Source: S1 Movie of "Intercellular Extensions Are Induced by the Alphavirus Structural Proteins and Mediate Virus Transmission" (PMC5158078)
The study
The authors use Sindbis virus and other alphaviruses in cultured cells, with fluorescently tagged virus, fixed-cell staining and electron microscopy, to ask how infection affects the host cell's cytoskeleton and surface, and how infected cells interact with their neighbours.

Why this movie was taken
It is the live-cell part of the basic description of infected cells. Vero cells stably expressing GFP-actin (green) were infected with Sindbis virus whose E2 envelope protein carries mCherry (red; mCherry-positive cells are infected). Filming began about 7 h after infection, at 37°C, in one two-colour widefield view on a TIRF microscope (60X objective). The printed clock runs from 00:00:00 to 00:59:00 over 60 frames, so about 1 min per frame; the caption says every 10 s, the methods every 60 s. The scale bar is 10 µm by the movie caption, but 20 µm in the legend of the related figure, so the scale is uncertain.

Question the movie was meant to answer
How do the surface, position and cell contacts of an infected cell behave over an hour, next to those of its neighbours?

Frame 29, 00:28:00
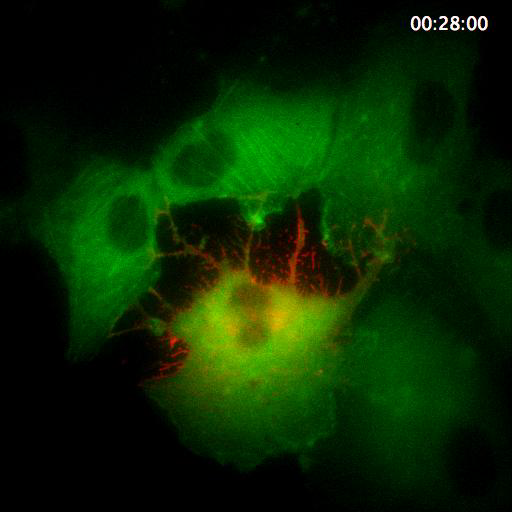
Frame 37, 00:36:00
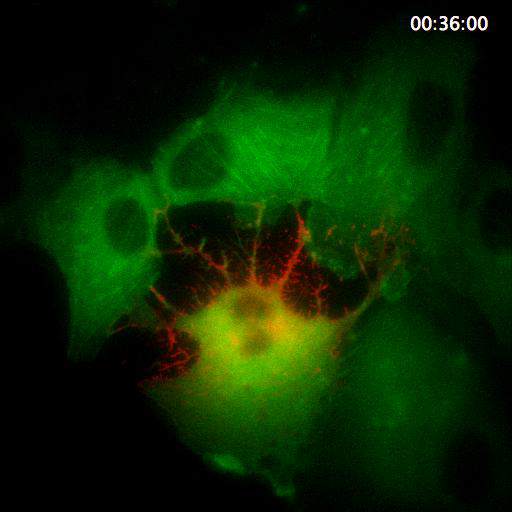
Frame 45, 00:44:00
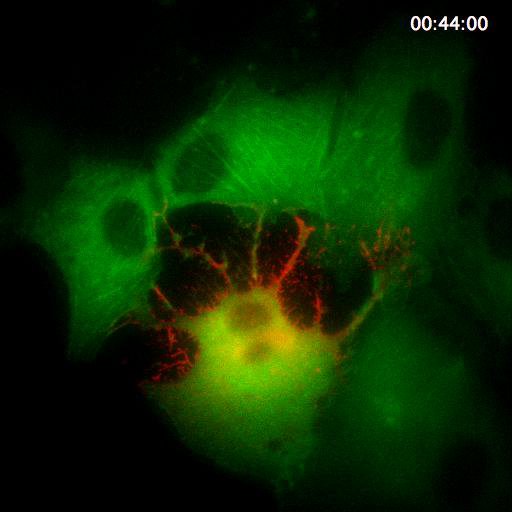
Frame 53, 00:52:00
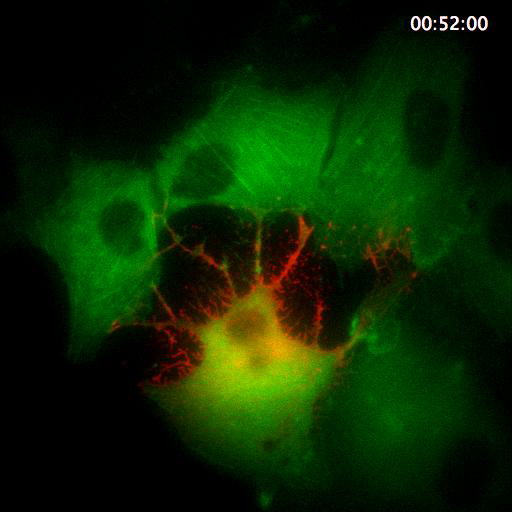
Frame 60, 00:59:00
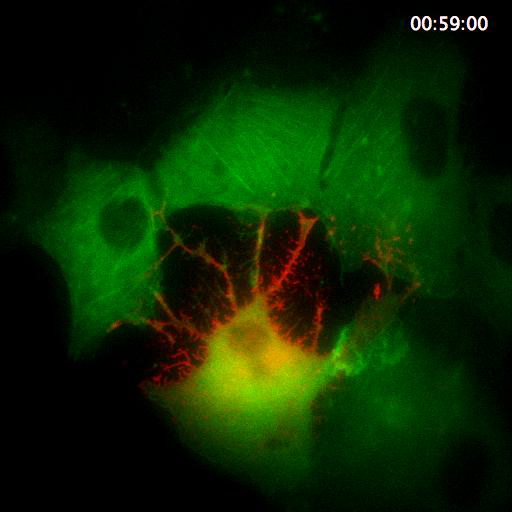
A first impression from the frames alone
Nuclear exclusion of GFP-actin is lost within one frame interval while actin fibres remain and the cell stays spread. Seen: the nucleus excludes GFP-actin from frame 1 to frame 53; by frame 54 its area is nearly as bright as the cytoplasm and stays so to the end, with perhaps one or more small dark spots left. Nuclei of the left and upper-right neighbours stay dark, which argues against a focus or exposure change. Straight fibres, some crossing over the nucleus in frames 41-53, remain afterwards. Established: the interphase envelope and active export keep nuclear actin low; mitotic envelope breakdown or rupture lets the pools mix quickly. Inference: mitotic entry is the ordinary explanation, but lack of rounding and persistence of fibres leave mechanical rupture open, perhaps from overlying actin or a pulling neighbour. No causal link to the bridges is shown.

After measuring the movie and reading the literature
Neighbour cell's nucleus abruptly fills with actin label
In one cell next to the infected one, the nucleus loses its barrier within a minute and fills with fluorescent actin; the cell may be starting to divide or its nuclear envelope may have burst, and the film ends too soon to tell.

What caused this event cannot be decided from the film: no DNA or envelope marker, no z-stack, and six minutes of follow-up. The event itself is clear.

An infected cell pulls away from its neighbours while tied to them by E2-bearing bridges. One E2-negative neighbour, above it, had kept GFP-actin out of its nucleus since the first frame. Between frames 53 and 54, one minute on the printed clock, the nucleus fills. It happens in 1 of 3 neighbour nuclei measured, once, in the paper's only movie.

The core-to-cytoplasm ratio is 0.42, then 0.73, 0.85 and 0.86-0.88. The step is 0.31, where preceding steps had an s.d. of 0.011 and never exceeded 0.03. The difference image has the shape of the nucleus, the fill is even from rim to centre, and the cytoplasm dims, though the gain and loss do not balance exactly. Registration and the two control nuclei do not change, and no red signal enters. Loss of the nuclear barrier is shown as far as one widefield plane allows.

Cause is inference. Mitotic envelope breakdown leads at about 55%: division is common in culture, mixing is fast and nearly complete, and influx of a soluble GFP fusion is how others time it. The available morphology speaks against it. The cell does not round and its footprint grows slightly, fibre contrast does not fall, and two dark spots, possibly nucleoli, stay fixed. Rounding has been timed as starting after breakdown in U2OS cells, so its absence is not decisive. The gradual nuclear darkening beforehand is not specific, because a nucleus that never filled also darkened.

Interphase rupture is a serious rival at about 37%. Published ruptures give the same sudden mixing and last 15 min on average, longer than the remaining film, but none occurred in 83 control cells over four hours.

Nothing ties the event to the bridges. At four sampled positions there is no lasting change, although one peak shifts 6 px for a single frame. There is no unbridged comparison.

The paper does not discuss the event, yet Fig 2A prints it: nucleus dark at 45 min, gone at 60. Both kinds of event are well documented. Only the setting is new, and it may be incidental. A DNA dye and 30 more minutes would settle it: condensation and division, or re-exclusion of actin.

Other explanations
1. Interphase nuclear envelope rupture, about 37% in all. For: intact fibres, one crossing the nucleus, no retraction, stationary nucleolus-like spots, an angular lower-left nuclear outline just before. Published events look alike: NES-reporter influx to near-equal levels, mean duration 15 min, so absent recovery over 6 min is uninformative. Against: 0 of 83 control cells in that study; no bleb, entry point or nuclear collapse seen, though 1 min sampling could miss an entry point.
2. Rupture caused by bridge pulling, about 5% (included in rival 1). Against: at 4 sampled bridge positions no lasting change at 53-54. One position moves 298 -> 304 -> 300 px in frames 52-54, and another switches between two peaks (260 and 274) both before and after; neither looks like a snap, but a small transient pull is not excluded. One event, no unbridged control.
3. Cytoplasm sliding over an intact nucleus, or a focus change, about 3%. Against: the change fills the nuclear outline in one interval, nearby fibres and edges stay, registration holds, 2 of 2 control nuclei stay dark. No z-stack.
4. Cell death, or infection of this cell, about 4%. Against: no blebbing or shrinkage seen, no nuclear red signal. Early infection without visible E2 cannot be excluded.
5. Splice, exposure or decoding artefact, under 1%: the frame difference at 53-54 is ordinary and control nuclei are unchanged.

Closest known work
Nearest: PMC5527285 (passages opened): sudden influx of a cytoplasmic NES reporter into interphase nuclei to near-equal levels, mean 15 min, 56 events in 292 cells after myosin phosphatase loss, 0 in 83 controls. Same: abrupt mixing in interphase-looking cells. Differs: two reporters, perturbed cells, recovery followed.
Equally near for the mitotic reading, PMC13258745 (passages opened): scores breakdown by influx of soluble GFP-tubulin and times the start of rounding after it. Differs: U2OS, DNA label.
PMC5778756 (passages opened): GFP-tubulin influx at permeabilisation in artificially flattened mitotic HeLa cells.
PMC8823707: barrier partly lost in prophase before lamina disassembly. PMC9106588: adhesion disassembly and rounding at mitotic entry. PMC8657813: interphase rupture by compressive actin fibres. PMC12583611: confined-migration rupture followed by nuclear actin filaments. PMC11796390: later alphavirus-bridge paper, no such event in the passages found. PMC3814971: parvovirus-triggered envelope breakdown. All opened as passages, not read whole.
Left as new: only the setting, one E2-negative neighbour held by alphavirus bridges, and that setting may be incidental.

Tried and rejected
Fixed first-guess ROIs sat partly on the nuclear rim and understated the step (18.6 grey against an earlier maximum of 11.4); replaced by a mask from the difference image. That mask is defined by the event, but its null comes from earlier frames of the same core. The first segmentation crashed. Radial contour tracking of the upper nucleus locked onto the gap below and was discarded; in the left-nucleus trace a 0.40 step comes from the tracker settling in the opening frames (0.97 -> 0.56), not from a nucleus filling. Threshold segmentation leaks into the thin margin at many frames, so no nuclear area trend is claimed. A whole-field search for fast brightening returned other sites as its top hits and not this nucleus, so it failed its positive control and says nothing about other events. Focus, drift, exposure and red bleed-through were tested and rejected. Bridge snapping was looked for and not found.

